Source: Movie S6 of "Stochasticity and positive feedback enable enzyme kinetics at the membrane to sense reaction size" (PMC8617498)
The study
The authors reconstitute soluble lipid-modifying enzymes and Ras activators on artificial membranes, without cells, and measure their reactions on membrane areas of different size.

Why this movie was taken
It tests an engineered enzyme, PTEN fused to the PI(4)P-binding domain of DrrA, so that the enzyme can bind its own product. At 170 nM in solution, it converts PI(3,4)P2 to PI(4)P on a flat supported lipid bilayer containing 2% PI(3,4)P2. The single grey channel is 20 nM Cy3-DrrA, a fluorescent sensor that binds PI(4)P, so brighter means more product; the imaging is by TIRF. On the left, chromium lines on the glass divide the bilayer into 5 × 5 µm corrals; lipids diffuse within a corral but cannot cross the lines. On the right is unrestricted bilayer. Both share the same solution. The printed clock, apparently min:s, runs from 00:00 to 24:50 over 150 frames, about 10 s apart. Scale bar 10 µm.

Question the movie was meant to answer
How does the product signal change over time in the corrals and in the unrestricted membrane?

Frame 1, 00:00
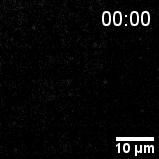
The PTEN–DrrA fusion has yet to build up detectable product: Cy3-DrrA binding is close to background on both halves of the membrane, and neither the corral grid nor a patch of PI(4)P can be made out. The few faint specks could be single sensors landing briefly or camera noise. Since TIRF mainly detects sensor held at the bilayer, this darkness fits a membrane still mostly in its PI(3,4)P2 form, though a little PI(4)P below detection cannot be excluded.

PTEN's phosphatase domain removes the 3-phosphate from PI(3,4)P2, leaving PI(4)P. The fused DrrA domain binds that PI(4)P, so each product lipid should help recruit or retain more enzyme from solution. This is designed positive feedback: slow at first, then accelerating as product accumulates, until substrate runs out. The sensor uses the same kind of binding domain, but at 20 nM against 170 nM enzyme it probably competes only modestly.

The experiment asks whether membrane area alters this reaction. Enzyme and sensor exchange with one shared solution, but lipids in a corral cannot mix with those next door. Each 25 µm² corral must therefore start its own feedback, probably from few, randomly timed binding events, whereas open bilayer can share product by diffusion.

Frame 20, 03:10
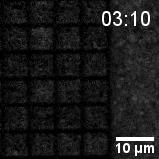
PTEN–DrrA has now made enough PI(4)P for the sensor to report it, and the reaction is gathering pace on both kinds of membrane. Cy3-DrrA stays near background for the first minute. The chromium lines then begin to stand out as dark gaps around faintly labelled corrals, and the signal keeps climbing to 03:10. A slow start followed by a steeper rise is what product-driven enzyme recruitment predicts, although slow delivery or binding of enzyme and sensor could also cause a delay.

The open bilayer starts no brighter than the corrals, overtakes the average corral at about 01:30, and by 03:10 is about 1.4 times as bright, with no sharp reaction front. Lipid diffusion probably spreads product there and averages out local differences. The corrals already differ: one in the second row has stayed ahead of its neighbours since about 01:40 and at 03:10 still matches the open bilayer. That could be an early lead in its private feedback loop, but at this low signal, local illumination or bilayer quality could produce a similar spread.

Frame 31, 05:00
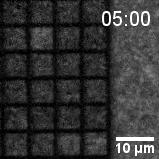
The feedback reaction is now pulling ahead on the open bilayer, while most corrals lag. Cy3-DrrA rises steadily on both membranes, but the open side gains more and by 05:00 is about 1.5 times as bright as the average corral. It does so across its whole area without a front, as expected if lipids and bound enzyme diffuse and share early product. A typical corral has only the few enzymes that landed in it, and their product cannot help its neighbours.

The second-row leader keeps pace with the open bilayer until about 03:30 and then falls slightly behind it, but at 05:00 it is still about 1.5 times as bright as most other corrals. One corral running this close to the open membrane argues against the chromium grid simply dimming them all by a third. Two adjacent corrals in the bottom row are also moving ahead. Persistent leads fit chance early recruitment amplified in private loops, though local differences in substrate or bilayer quality remain possible. By contrast, a fourth-row corral that was slightly ahead at 03:10 now keeps only a slim lead over its row. No region has visibly plateaued, so substrate probably remains.

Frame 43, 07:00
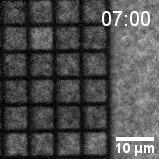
PTEN–DrrA is converting PI(3,4)P2 at close to its top speed in both compartments. On the open bilayer Cy3-DrrA climbs smoothly and everywhere at once, fastest at about 05:20 and a little slower by 07:00; the corrals climb steadily at roughly two thirds of that peak speed. The brightness gap therefore widens, but the average corral stays at about two thirds of the open bilayer's brightness throughout. Lipid mixing probably lets each productive recruitment event benefit a large area, whereas a corral still depends on its own few enzymes.

The corrals are not stalled: nearly all have brightened, so enzyme is working in them too. The second-row leader rises in step with the open bilayer, holding at just over nine tenths of its brightness, and remains about 1.4 times as bright as most other corrals. Its proportional lead is shrinking slightly, so it looks like an early starter on a similar course rather than a corral running away from the rest; a local membrane difference could look similar.

The bottom row now runs ahead almost as a whole, with its leftmost corral joining around 06:00. Separate corrals should vary independently, so this clustering hints at a shared cause, such as illumination or bilayer quality, although chance remains possible. Neither side has clearly plateaued.

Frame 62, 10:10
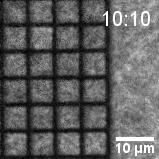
The open bilayer reaches the end of its fast phase while the corrals catch up. Cy3-DrrA there stops climbing within about a minute, near 07:45, and then gains only a few per cent by 10:10, whereas nearly every corral keeps brightening gradually, fast until about 09:00 and more slowly after. The gap halves, and the corrals go from two thirds to about 85% of the open bilayer's brightness. The simplest reading is that PTEN–DrrA has used up most of the PI(3,4)P2 on the open side, so further recruitment has little left to convert; a sharp stop fits product-bound enzyme being most abundant just as substrate runs out. Sensor saturation, or competition from the enzyme's own DrrA domain, could also flatten the signal.

The second-row leader gains little after about 08:30, and its neighbours close in, leaving it about 15% above most other corrals. That convergence fits a head start towards a similar substrate-limited endpoint, and argues against a fixed difference in illumination as the main cause of its early lead. The bottom row stays modestly ahead, its corral nearest the open bilayer now as bright as the leader, so a local membrane or illumination effect remains possible there. No corral switches on abruptly: confinement appears to slow the reaction rather than block it.

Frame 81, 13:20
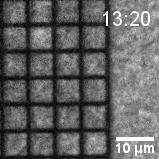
Cy3-DrrA has nearly levelled off on both membranes, so net PI(4)P production now appears slow or finished. The open bilayer gains only about 4% from 10:10 to 13:20, supporting the earlier reading that most of its accessible PI(3,4)P2 is spent. The corrals reach their highest average level by about 12:40 and stop there, still dimmer than the open side, so the narrowing gap has stalled.

No opposing kinase is listed to hold PI(4)P at a lower steady level, so a working corral should eventually use up its substrate too. The dimmer plateau need not mean unfinished conversion: in the companion movie of PTEN without DrrA, on the same substrate and with the same sensor, corrals also level off at about 85% of the open bilayer. Less detected light near the chromium or less accessible lipid within the grid could produce this offset.

The second-row leader stays about 15 to 20% above most other corrals instead of merging with them, and the bottom-row corral nearest the open bilayer matches it. A lasting excess of this size suggests a small local membrane or illumination difference, on top of the larger early lead that has now gone.

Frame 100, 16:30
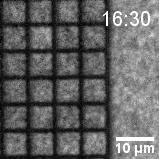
PTEN–DrrA shows no further burst of PI(4)P production on either membrane. Cy3-DrrA on the open bilayer creeps up by about 2 to 3% through 16:30, while the corrals on average dip by a similar amount. The plateau is what one would expect if substrate is nearly spent and nothing removes the product. The held signal also suggests that bleached sensor is replaced from solution.

The corrals do not close the gap; it widens slightly. With no opposing enzyme listed, lasting feedback differences should show up as a delay, with corrals eventually reaching the same product density. Corrals that have stopped rising yet stay dimmer therefore point to a lower light yield or less accessible lipid inside the grid, rather than to conversion still under way. The small opposite drifts could come from either a slow change in bound sensor or a change in focus; nothing in the movie tells them apart. The smaller area's effect on the reaction is better judged from the earlier rise than from this gap.

The second-row leader flickers from frame to frame but keeps an average excess of about 15%, which fits a small local difference beneath the flicker.

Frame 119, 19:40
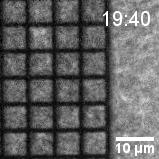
The membrane barely changes: Cy3-DrrA stays nearly level in the corrals through 19:40 and gains about 2% on the open bilayer, so PTEN–DrrA is making little or no further PI(4)P on either side. The shifting mottling on the open bilayer does not last between frames, so it gives no evidence of stable PI(4)P patches.

The corrals have now stayed dimmer for more than six minutes and the gap is widening slightly, not closing, which strengthens the case for a lower light yield or less accessible lipid within the grid. If so, part of the early brightness gap that I read as a lag is this same offset. It cannot be all of it: the average corral had about 65% of the open bilayer's brightness at 05:00 but 85% at 10:10, so corrals were further from their own endpoint during the rise. They were also still climbing from about 07:45 to 10:10, after the open bilayer had stopped.

The second-row leader and the bottom-row corral nearest the open bilayer both stay about 16% above most others. With production apparently over, this small lasting excess fits a local membrane or illumination difference better than continuing feedback.

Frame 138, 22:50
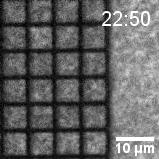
PTEN–DrrA adds little or no further PI(4)P on either membrane: through 22:50 Cy3-DrrA on the open bilayer edges up by about 2% and the corrals edge down by about as much, so the brightness gap keeps widening slowly. If the corrals were still converting leftover substrate they should brighten, so this drift is not a late phase of their reaction. The product also persists, as expected with no opposing kinase listed to remove it.

The corrals have settled at broadly similar levels, and none is left dark. Confinement therefore did not trap any visible corral in an unreacted state. With a one-way reaction, chance recruitment can shift when a corral converts, but probably not where it ends.

The second-row leader still averages about 16% above most other corrals, compared with about 55% at 05:00. A fixed local brightness difference can explain the lasting part but not the larger early part, so the leader probably had a real head start as well, though it is a single corral and a local difference in lipid or enzyme density could also have sped it up.

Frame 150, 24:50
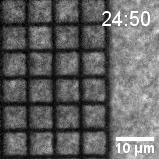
The membrane ends the movie much as it was at 22:50: PTEN–DrrA adds no detectable net PI(4)P on either side. Cy3-DrrA stays level through 24:50, and the changes within single corrals are no larger than flicker. About twelve minutes without a renewed rise in the corrals fits a one-way reaction that has run out of accessible substrate, although substrate itself is not measured. The slow drift since 10:10, about 10% up on the open side and 4% down in the corrals, remains unexplained.

Over the whole movie, both membranes convert smoothly after a lag, but the open bilayer rises and levels off sooner. Scaled to each side's first plateau, the open bilayer is half converted at about 04:40 and the average corral at about 05:35. Because the corrals plateau dimmer, this timing is firmer evidence of slower conversion than the brightness gap.

Enzyme landing per unit area should be similar on both sides, so averaged kinetics alone would predict similar speeds. Probably, enzyme numbers in a corral are small enough for chance recruitment to delay its private feedback, whereas open bilayer pools many such events. The companion movie of PTEN without DrrA supports a role for feedback: there both sides reach half signal together, at about 01:05. That reaction used more enzyme and ran faster, and PTEN itself is held slightly longer by PI(4)P in other work (PMC7048775), so it is not a perfect feedback-free match.

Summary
PTEN–DrrA removes the 3-phosphate from PI(3,4)P2 and can bind the resulting PI(4)P, so product should recruit or retain more enzyme. At 00:00 the membrane carries no detectable product. Cy3-DrrA begins to report PI(4)P after about a minute; the open bilayer overtakes the average corral at about 01:30 and by 05:00 is about 1.5 times as bright across its whole area, with no visible front. Probably lipid and enzyme diffusion pools early product there. Most corrals lag, apart from one leader in the second row, which matches the open bilayer until about 03:30, and two in the bottom row. The open bilayer stops climbing fast near 07:45, while the corrals keep rising until about 10:10. Afterwards both sides stay close to plateau, the corrals dimmer; the gap widens slowly because the open side creeps up about 10% and the corrals slip about 4%. With no opposing kinase listed, the plateau most simply means that accessible substrate is spent, although substrate is not measured and saturated or competed sensor could also flatten the signal.

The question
In both compartments PI(4)P signal rises smoothly after a lag and then levels off, but open bilayer rises faster and plateaus earlier and brighter. The movie answers this clearly: 05:00 shows the gap, 07:00 to 10:10 the corrals still climbing after the open side stops, and 13:20, 19:40 and 24:50 the plateaus. The unequal plateaus require each trace to be scaled to its own endpoint; when that is done, the open bilayer reaches half signal at about 04:40 and the average corral at about 05:35, so confinement delays the reaction by nearly a minute. This movie alone cannot show that feedback is the cause. The companion movie of PTEN without DrrA supports it: corrals and open bilayer reach half signal together at about 01:05. That reaction used 3 µM enzyme and ran faster, so a match at equal speed would be stronger.

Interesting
Most corrals lag together, with half-times between about 5.3 and 6.2 minutes and only a few leaders, the earliest at about 4.6. Corral-sized patches of open bilayer differ by only a few seconds, so the barriers do let corrals drift apart. Rare random starts alone might scatter them more widely, so confinement may also lower the average rate. Confidence is moderate for the lag, low for the mechanism. Measuring half-times in many corrals of several sizes, with and without the DrrA domain at matched speeds, would separate these.

The corrals stay dimmer through the plateau. Corrals also plateau dimmer in the companion PTEN movie, where they do not lag, so incomplete conversion through slower feedback is an unlikely cause. In the companion movie of another fusion, DrrA–OCRL, corrals lag by a similar time yet end as bright as the open bilayer, so a dim plateau is not needed for a lag. Less detected light near chromium or less accessible lipid remains possible for the offset, and its slow widening is unexplained. An inert fluorescent lipid and a PI(3,4)P2 sensor would test it.

The second-row leader is about 55% brighter than most other corrals at 05:00 but only about 15% brighter from 10:10 to the end. An early head start probably explains the part that disappears, and a local membrane or illumination difference the part that lasts; one bottom-row corral keeps a similar lasting excess. Confidence is low, from one run. Regenerating substrate and repeating the reaction would show whether the same corrals lead again.

